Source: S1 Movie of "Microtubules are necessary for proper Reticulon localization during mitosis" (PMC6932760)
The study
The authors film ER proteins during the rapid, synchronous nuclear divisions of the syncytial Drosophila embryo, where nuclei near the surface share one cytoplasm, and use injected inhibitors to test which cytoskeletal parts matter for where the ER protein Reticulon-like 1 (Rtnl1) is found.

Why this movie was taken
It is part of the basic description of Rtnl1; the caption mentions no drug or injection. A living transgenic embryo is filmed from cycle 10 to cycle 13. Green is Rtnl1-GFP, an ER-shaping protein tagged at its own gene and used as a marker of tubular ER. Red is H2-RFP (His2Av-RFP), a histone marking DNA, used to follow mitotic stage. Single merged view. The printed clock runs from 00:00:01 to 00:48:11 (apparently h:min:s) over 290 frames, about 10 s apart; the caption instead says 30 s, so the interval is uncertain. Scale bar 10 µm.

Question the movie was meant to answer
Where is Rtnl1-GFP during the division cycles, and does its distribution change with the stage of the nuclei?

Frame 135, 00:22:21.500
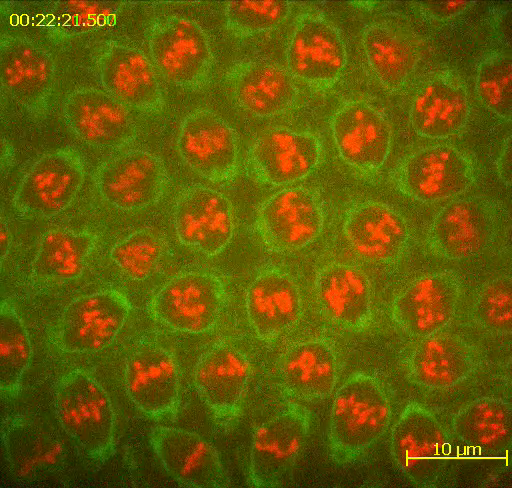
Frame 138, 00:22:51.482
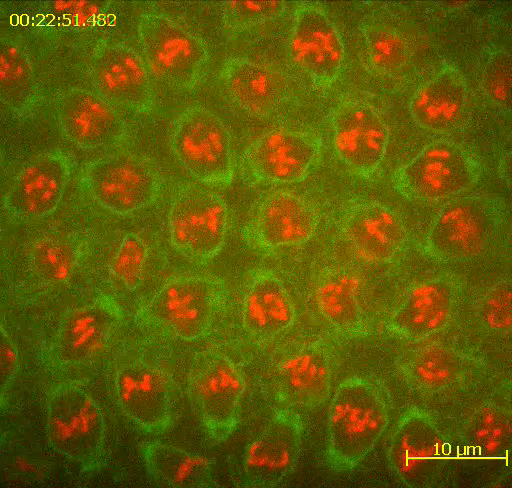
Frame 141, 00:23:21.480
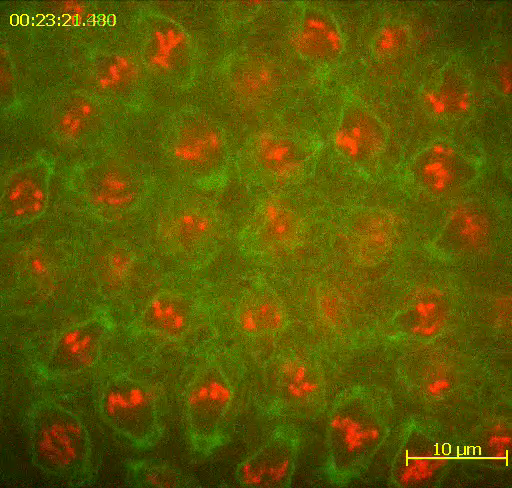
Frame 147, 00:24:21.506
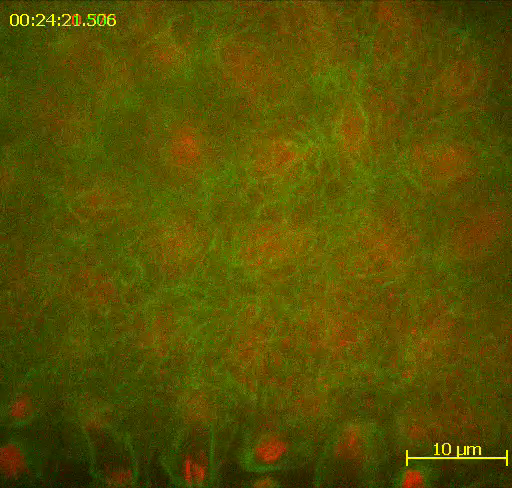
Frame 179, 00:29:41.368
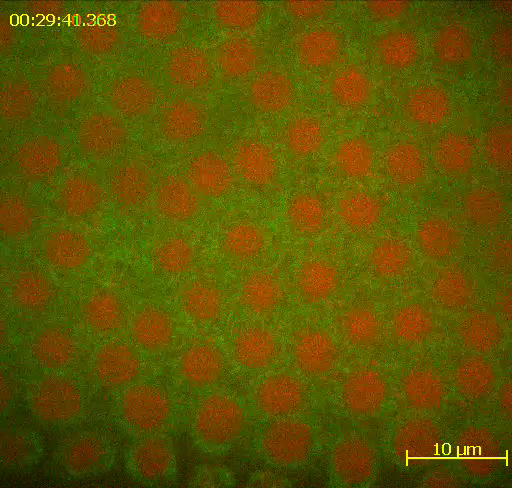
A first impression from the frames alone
Rtnl1-rich patches persist near an apparently sinking nucleus, some without a visible nucleus. In frame 166, when Rtnl1 is otherwise dispersed, a few discrete Rtnl1 patches remain in this region; at least one is next to the bright nucleus and others stand apart. The nucleus lies several micrometres from the earlier small laggard, so it could be its daughter. Established knowledge: when damaged nuclei fall inward their centrosomes can detach and remain at the cortex. Inference: the isolated patches may be ER held by orphan centrosomes, which would mean a centrosome can organise Rtnl1 without its nucleus and outside mitosis. They could instead belong to nuclei out of plane.

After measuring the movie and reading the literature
Bright ER patches follow ordinary mitoses too
In one fly embryo, a few bright endoplasmic-reticulum patches appear soon after three of four divisions, and in two of those three no abnormal nucleus is in view, so the patches seen around one abnormally bright nucleus give little reason to invoke abandoned centrosomes.

As nuclei finish the third filmed mitosis they leave the focal plane and the Rtnl1 signal becomes even. About two minutes later a nucleus unusually rich in histone appears at left, reaches its largest outline in frame 167 and vanishes by frame 174 while its neighbours grow into view. It lies at a different depth, probably deeper, and looks like a nucleus falling inward. Six compact Rtnl1 patches appear at the same time, one of them possibly the rim of that nucleus. The strongest reaches z 9.7 against a maximum of 5.5 in the 13 frames 148-160, without DNA signal. Patches and nucleus are both real.

The proposed link is not supported, though not every number is against it. Two of the five patches apart from the possible rim lie within 8 µm of the bright nucleus, where about 0.5 would be expected by chance, and this cycle has the most patches. But three lie 13-36 µm away. Five similar patches, including the brightest (z 11.1), follow the first and second mitoses, when no bright nucleus is in view. None follows the fourth, where the detector is weakest. In all, patches occur after 3 of 4 mitoses in one embryo. They do not visibly persist from the poles: nothing exceeds background for more than ten frames beforehand. Most sit 3-5 µm from the nearest detected nucleus, a few measurements falling to 2.1-2.6 µm, so out-of-plane nuclei are unlikely for most but not excluded.

The simplest account is that small ER clumps form, or are seen, at or below the nuclear layer early in interphase, and one fixed plane catches a few. Whether they disperse or merely leave the plane cannot be decided. Their identity is untested. The source reports bright Rtnl1 at the telophase midbody, and annulate lamellae reappear at late mitosis and decline through interphase; either fits roughly in timing, but both should be more numerous.

No centrosome or microtubule is marked, so an orphan centrosome cannot be excluded for the two nearby patches. Nor would the principle be new: the source attributes Rtnl1 away from spindles to free centrosomes under ciliobrevin and shows ER at free centrosomes after dynein RNAi. Colchicine embryos form Rtnl1 packets, so a clump by itself is not evidence of an aster. Descent of the bright nucleus from the earlier small laggard could not be settled. The other two movies offer no comparable normal exit. Co-filming centrosome, microtubule and nuclear-pore markers in z would settle it.

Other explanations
1. ER held by orphan centrosomes of the sinking nucleus: about 12% for A or E, near zero for C and for cycles 10-11. For: free centrosomes gather ER in the source; A and E lie within 8 µm; most patches in this cycle. Against: no centrosome marker; similar patches without any bright nucleus; patches share the plane with the deep nucleus and fade as ordinary nuclei fill it, whereas orphan centrosomes are expected to stay at the cortex (inference); no continuity with poles.
2. ER of ordinary nuclei out of plane: about 20%. For: nuclei are entering the plane; nearest detected centre falls to 2.1 µm (frame 95) and 2.6 µm (frames 32, 165). Against: most measured frames give 3-5 µm, in gaps. The nucleus detector is noisy while nuclei are faint, so this is only moderately tested.
3. Noise or compression: under 5%. Patches A in cycles 10-12 hold 6-9 frames and move with the cytoplasm.
4. Microtubule-independent Rtnl1 clumping: possible; colchicine embryos show large packets (S2, Fig 3B), so a clump alone does not imply an aster. Drug and stage differ.

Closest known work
Nearest opened: PMC6932760 (source). Same: Rtnl1/ER at free centrosomes without a nucleus. Differs: drug or RNAi, in mitosis. Left as new: only the short-lived patches in early interphase of an untreated embryo, cause unknown. PMC4331435 (opened in passages): ER at centrosomes, bright telophase mid-zone, then spread; no isolated patches in passages read. PMC4967450 (opened in passages): annulate lamellae reappear in late mitosis and decline through interphase in the same embryo stage; same timing, but pore markers and many per field. PMC10690056 (opened in passages): ER aggregates at poles in Rab1 knockdown. PMC9671068 (opened; no match for words searched). PMC6713755 (abstract only): ER at poles without dynein in spermatocytes. PMC2120918 (Debec 1996, free centrosomes): could not be opened.

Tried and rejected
Linking the bright nucleus to the laggard: windowed tracking 143->163 put the laggard at (68,286) and a neighbour at (12,297) against (66,324) observed; backward tracking gives (97,304); tracker error about 1 µm over 6-9-frame validation runs. Undecided, slightly favouring the laggard over that neighbour. Plane direction by nuclei per band: first count swamped by noise, second only roughly supports edge-first return. Positive control: detector finds 5 poles with z at least 6 in cycle 10 metaphase (frames 7, 9) but none in cycle 11-13 metaphase frames, where strong structure inflates the noise estimate; so absence in cycle 13 and disappearance after frame 170 are weak. Time and depth could not be separated.

